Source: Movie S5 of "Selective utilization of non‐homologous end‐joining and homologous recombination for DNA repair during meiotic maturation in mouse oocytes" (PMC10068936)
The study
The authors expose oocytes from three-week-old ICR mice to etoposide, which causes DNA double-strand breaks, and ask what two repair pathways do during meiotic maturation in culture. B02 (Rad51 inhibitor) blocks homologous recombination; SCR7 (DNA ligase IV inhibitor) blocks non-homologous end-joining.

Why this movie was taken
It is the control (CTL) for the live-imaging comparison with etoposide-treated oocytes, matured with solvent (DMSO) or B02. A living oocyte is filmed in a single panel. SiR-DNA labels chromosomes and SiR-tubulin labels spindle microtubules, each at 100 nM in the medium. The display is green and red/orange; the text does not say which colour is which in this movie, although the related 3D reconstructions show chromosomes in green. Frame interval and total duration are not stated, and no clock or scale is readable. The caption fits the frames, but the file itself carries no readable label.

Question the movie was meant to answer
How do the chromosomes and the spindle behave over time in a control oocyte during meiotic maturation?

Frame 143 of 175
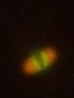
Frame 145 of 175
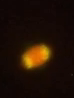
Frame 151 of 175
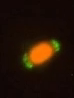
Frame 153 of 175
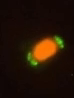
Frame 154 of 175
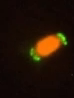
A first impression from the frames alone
Homologues keep separating after pole microtubules fade and a very bright central spindle appears. Seen: at frame 143 SiR-tubulin extends beyond both DNA bands. By 145 it no longer clearly does, and by 150-151 the DNA lies outside a dense midzone with a dim gap between them, while the sets are about 1.7 times farther apart than at 145. The tubulin signal rises far above metaphase level, beyond a simple rearrangement by eye. The metaphase II spindle later returns to the dim level, arguing against a lasting gain change. Known: C. elegans oocytes can separate chromosomes by microtubules between the sets after poles disassemble. Inference: late mouse anaphase I may include a between-chromosome pushing component. The rise could also report microtubule stabilisation, because the dye prefers polymer.

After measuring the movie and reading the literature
Tubulin signal doubles between separating chromosomes
In all four filmed mouse egg cells, the tubulin dye signal about doubles between the chromosome sets as they part in the first meiotic division and fades outside them, but the films cannot tell whether the chromosomes are pulled to the ends or pushed from the middle.

When a mouse oocyte divides for the first time, its homologues part on a spindle without centrosomes. The first reader saw them go on separating after pole microtubules faded and a brilliant central spindle appeared, and suspected a push from the middle.

Force cannot be tested here: nothing cuts or blocks the midzone, and there is only one untreated oocyte. My own indirect test also failed. If chromosomes were only drawn to existing poles they should stop inside the earlier spindle. DNA centres do so at one threshold in 4 of 4 oocytes, two by only about 1 px. With half-maximum edges they are inside in 1, level in 1 and slightly outside in 2, and outer DNA edges pass the former ends in all 4. That result neither shows nor excludes a push.

What is seen is solid in outline. The tubulin signal about doubles as the sets part: x2.04, x2.1 and x2.07 without clipped pixels in three oocytes, x1.54 almost unclipped and x2.1 clipped in the fourth. DNA signal does not rise, though it dips by 22% in the main movie, and its background is fixed. Display gamma is unknown. Tubulin outside the DNA falls from 2437 to 129 units between 143 and 147. This is later than described: at 145 it still reaches 16 px from the centre with DNA at 10 px. The gap between midzone and DNA is a blurred shoulder, not a demonstrated empty space.

Most movement precedes the fading. What remains is about 17% in the main movie, none measurable in S6, about 20% in S7 and 12% in S8. These are a few pixels over few time points, and colour separation in S7 and S8 is imperfect.

The source paper shows the bright midzone in Fig. 5A at 11 h, and says only that control chromosomes segregate equally. The nearest study, with the same dye and dose in mouse meiosis I, already describes poleward travel throughout anaphase, early elongation, clustering at poles and midzone narrowing. Pushing is established by ablation in worm oocytes, where tubulin signal falls from mid to late anaphase.

I keep the ordinary mouse anaphase I sequence as the description (about 80%), and leave the force open: some late push about 35%, a push as main driver about 10% (inference). What seems left over is the size of the tubulin rise, unreported in the passages I read; dye binding to stable polymer may contribute. Unsaturated, one-minute imaging with tagged tubulin and midzone ablation would decide.

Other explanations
1. A between-chromosome push contributes late. For: movement after fading in 3 of 4; outer DNA edges pass the former ends in 4 of 4; midzone signal doubles in 4 of 4. Against: most movement precedes fading; none measurable after it in S6; residual motion is a few px at 74-78 px image width; worm central spindles lose about 25% of signal from mid to late anaphase, unlike here. No perturbation. Some contribution: about 35%; main driver: about 10%.
2. Display artefact. For: clipping from 147, small colour-mixed video, unknown gamma, negative pole values in S7/S8. Against: doubling present before any clipping in 3 of 4; background fixed in the main movie; DNA does not rise. As cause of the brightening: about 5%; of the dim gap: about 65%.
3. Dye stabilisation or loading. For: red climbs through the whole film. Against as sole cause: jump within a few time points in 4 of 4, and dim metaphase II spindle in the main movie. As a contributor: about 40%.
4. Tilt or focus. For: widefield camera. Against: same order in 4 of 4, none showing pole loss without midzone gain. About 5%.

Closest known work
Nearest: PMC6168559 (opened in passages). Same species, division, dye and dose. Poleward movement throughout about 25 min of anaphase, spindle elongation of 8.2 um, chromosomes clustering at poles while the midzone narrows; MAP7-GFP confirms spindle length and midzone width. Left over here: the doubling of tubulin signal and a timed pole-side loss, for which I found no measurement there (passages only). It cites FitzHarris 2012 on mouse-egg anaphase order, not opened.
PMC5684144 (opened): worm oocytes; pole remnants disassemble, ablation shows the central spindle is required. Same layout; differs in species, causal test, and a 25% fall in tubulin signal.
PMC2664963 (opened in passages): mouse meiosis II; taxol impaired chromosome poleward movement although a midzone-induced furrow formed. Different division; taxol also alters the midzone.
PMC10979585 (opened in passages): midzone with PRC1 in mouse anaphase/telophase I, lost after KIFC3 antibody; no force test in passages read.
PMC9769001 (opened in passages): TPX2 at minus ends of midzone bundles, later close to chromosomes between the sets; fixed cells.
PMC7341875 (opened in passages): SiR-tubulin anaphase speed and length; no midzone brightness found.

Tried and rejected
Withdrawn from my first version: "chromosomes never pass the earlier spindle length, 4 of 4". It holds for DNA centres at one threshold, fails at half-maximum in 2 of 4 and for outer DNA edges in 4 of 4. Also withdrawn: a stable DNA sum (it dips 22% in the main movie) and a 100-fold pole loss (the floor is noise). Spindle lengthening is not resolved in S7 (about 1 px). Gain change: rejected for the main movie by fixed background and DNA not rising. Clipping as source of the rise: rejected in 3 of 4; S7 has 2 clipped pixels at x1.54. Spliced order: duplicates only. Microtubule-free gap: not shown. SiR-DNA and SiR-tubulin are by name the same far-red dye family and the Methods do not say how they were separated, so tubulin values near DNA are unsafe. Searches for pushing or a tubulin rise in mouse oocyte anaphase found none.

